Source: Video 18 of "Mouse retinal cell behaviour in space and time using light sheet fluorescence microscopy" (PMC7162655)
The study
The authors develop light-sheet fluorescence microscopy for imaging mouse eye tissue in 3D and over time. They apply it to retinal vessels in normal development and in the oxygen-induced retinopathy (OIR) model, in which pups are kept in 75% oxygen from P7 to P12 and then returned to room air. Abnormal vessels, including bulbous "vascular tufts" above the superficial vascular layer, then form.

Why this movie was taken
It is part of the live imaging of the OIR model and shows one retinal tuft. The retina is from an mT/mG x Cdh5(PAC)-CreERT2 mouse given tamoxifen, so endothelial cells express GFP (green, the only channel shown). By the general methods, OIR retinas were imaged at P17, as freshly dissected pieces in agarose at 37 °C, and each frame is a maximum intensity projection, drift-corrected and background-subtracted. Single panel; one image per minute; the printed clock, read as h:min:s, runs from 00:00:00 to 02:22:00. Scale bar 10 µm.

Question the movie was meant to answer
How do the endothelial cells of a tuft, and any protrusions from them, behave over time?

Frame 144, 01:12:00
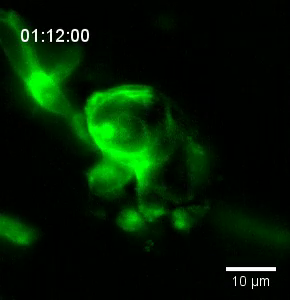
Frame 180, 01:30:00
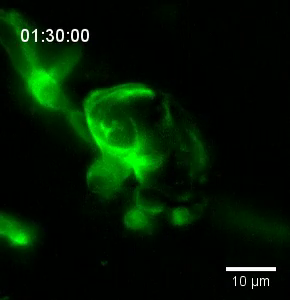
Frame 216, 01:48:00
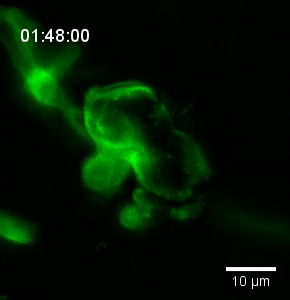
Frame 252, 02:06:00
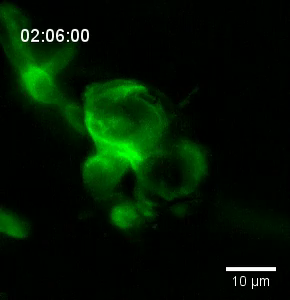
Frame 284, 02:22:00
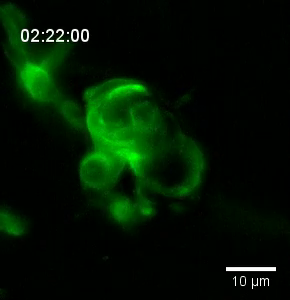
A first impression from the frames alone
A tuft compartment appears to inflate, then its thin wall buckles and a partition appears, within about 25 min. Seen: the smooth inner contour is about 8 µm across at 01:57. By 02:06-02:13 a thin far wall bounds a dome about 15 µm wide. At 02:17 that wall is crooked and scalloped, and at 02:22 a thin partition outlines a smaller chamber. Inference: a smooth, taut wall that later wrinkles fits a rise and loss of internal pressure or wall tension. Blood flow is absent in the explant, so the drive would have to be local, such as fluid secretion, vacuole fusion, osmotic swelling or endothelial contractility. An inflate-and-collapse event in a non-perfused tuft is not explained by the VEGF and sprouting background. A change of imaged depth is the main alternative, but depth alone does not readily turn a smooth wall into a wrinkled one.

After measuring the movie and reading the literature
A tuft wall bulges out, then partly retreats
In one abnormal vessel knot of a dissected, diseased mouse retina, a thin wall bulged outward by about 6 micrometres in a quarter of an hour and its upper part then sank back, most likely a large slow cell-membrane bulge (bleb), although a real change in volume could not be tested.

The test that would decide this, enclosed volume over time, cannot be run: the movie is a projection. It is also one event in one tuft. What follows is about a wall's projected position.

That wall does move. On a line across the upper shoulder it goes from 8.1 to 14.0 µm from a fixed point between 01:54 and 02:10, then back to 12.4 µm by 02:20. Four of four reference patches moved less than 1 µm over the same period. To ask whether this is one wall or several shown in turn, I linked the early ring to the late wall along 13 rays. They joined in both directions on 4, all at the upper shoulder, and backward in time on 9. Forward tracking often stayed on an inner band instead. By eye the rising wall is continuous over a wider arc. I therefore claim one moving wall for the upper shoulder only.

The retreat is less general than the first reader thought: 5 of 13 rays came back, all upper. That counts against a uniform collapse. The kinks seen from about 02:13 are supported only weakly, since the roughness measure rose as contrast fell and was already high at frame 249. The 'partition' appears abruptly at 02:20, but whether it is new membrane is untested.

The best guide to the cause is Video 19, one of two other movies of the same disease model, outside a tuft. There a thin membrane balloon swells from about 02:02 and then breaks up into smaller rounded bodies. The authors call that behaviour blebbing-based. Endothelial blebs that retract, persist or bud secondary blebs are known in zebrafish. A large slow bleb in an ageing explant is my first choice, at about 50%. Three-dimensional reshaping of a folded wall is close behind, at about 30%, because tufts are knotted and cup-like and only part of the wall retreated. A pressurised closed lumen remains possible, at about 12%, with no direct evidence. Pressure, cell death and explant stress are all inferred.

No such dome was seen in Video 20 or in sampled frames of the two normal movies, which are short or coarse in time. The source paper uses this tuft only for filopodia in Figure 7a. What is left as new is a single bulge, and perhaps a bleb, in a tuft without blood flow. The original z-stack with a lumen tracer would settle it.

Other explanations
1. 3D reshaping, sliding or rotation of a folded tuft wall without volume change: about 30%, raised. For: only the upper 5 of 13 rays retreat; an inner band and an outer wall separate; the wall crept inward 2 µm before the event; tufts are knotted, swirled and cup-like. Against: the wall bows out convexly and the silhouette grows.
2. A closed multicellular lumen that inflates and loses tension (first reader): about 12%. For: smooth convex wall, later kinked. Against: no lumen marker, no volume, no evidence of a seal, and no uniform deflation.
3. Mitotic rounding and division: about 4%. For: round profile about 25 min before a partition; the paper reports dividing cells. Against: the profile enlarges to about 16 µm, no symmetric furrow.
4. Drift, focus or several fixed walls shown in turn: about 4%. For: 9 of 13 rays did not link forward. Against: continuous upper trace, 4 of 4 still references, maximum projection.

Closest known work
Nearest: PMC7603353 (opened). Endothelial Marcksl1 overexpression in zebrafish gives blebs of apical and basal membrane filled with luminal content; of 100 blebs, secondary blebs in 27, retraction in 52, persistence in 27. Same: endothelial bulges that expand, retract or persist and bud secondary blebs. Differs: overexpression, blood flow present, fish. Left as new: one such event, if it is one, in a tuft of an unperfused retinopathy explant.
PMC7162655 (source, passages and figures opened): blebbing-like motility outside tufts; this event not described.
PMC9944300 (opened): giant vacuoles of Schlemm's canal endothelium as inverse blebs, forming in about 15 min under a pressure drop and shrinking in minutes after its removal. Differs: imposed pressure.
PMC11841990 (opened): aquaporin water inflow enlarges zebrafish tip cells. Same: local hydraulic drive. Differs: no dome cycle.
PMC4632591, PMC3513597 (abstract openings only): bleb retraction; oncotic swelling with blebbing.
Searches on OIR live imaging found only the source paper.

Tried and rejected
Steepest-edge rays hopped between walls. The 45-degree ridge track followed another structure before frame 245 and the horizontal track lost the wall. A second tracker slipped to an inner band on 5 of 7 rays, explained by a check. First contour roughness failed; the second is confounded by falling contrast. Silhouette before frame 221 is confounded by bleaching. Global drift, focus loss and splicing were rejected; the clock irregularity near frame 249 is one unduplicated image. My earlier claim of one unbroken trace across the whole dome was narrowed to the upper wall.

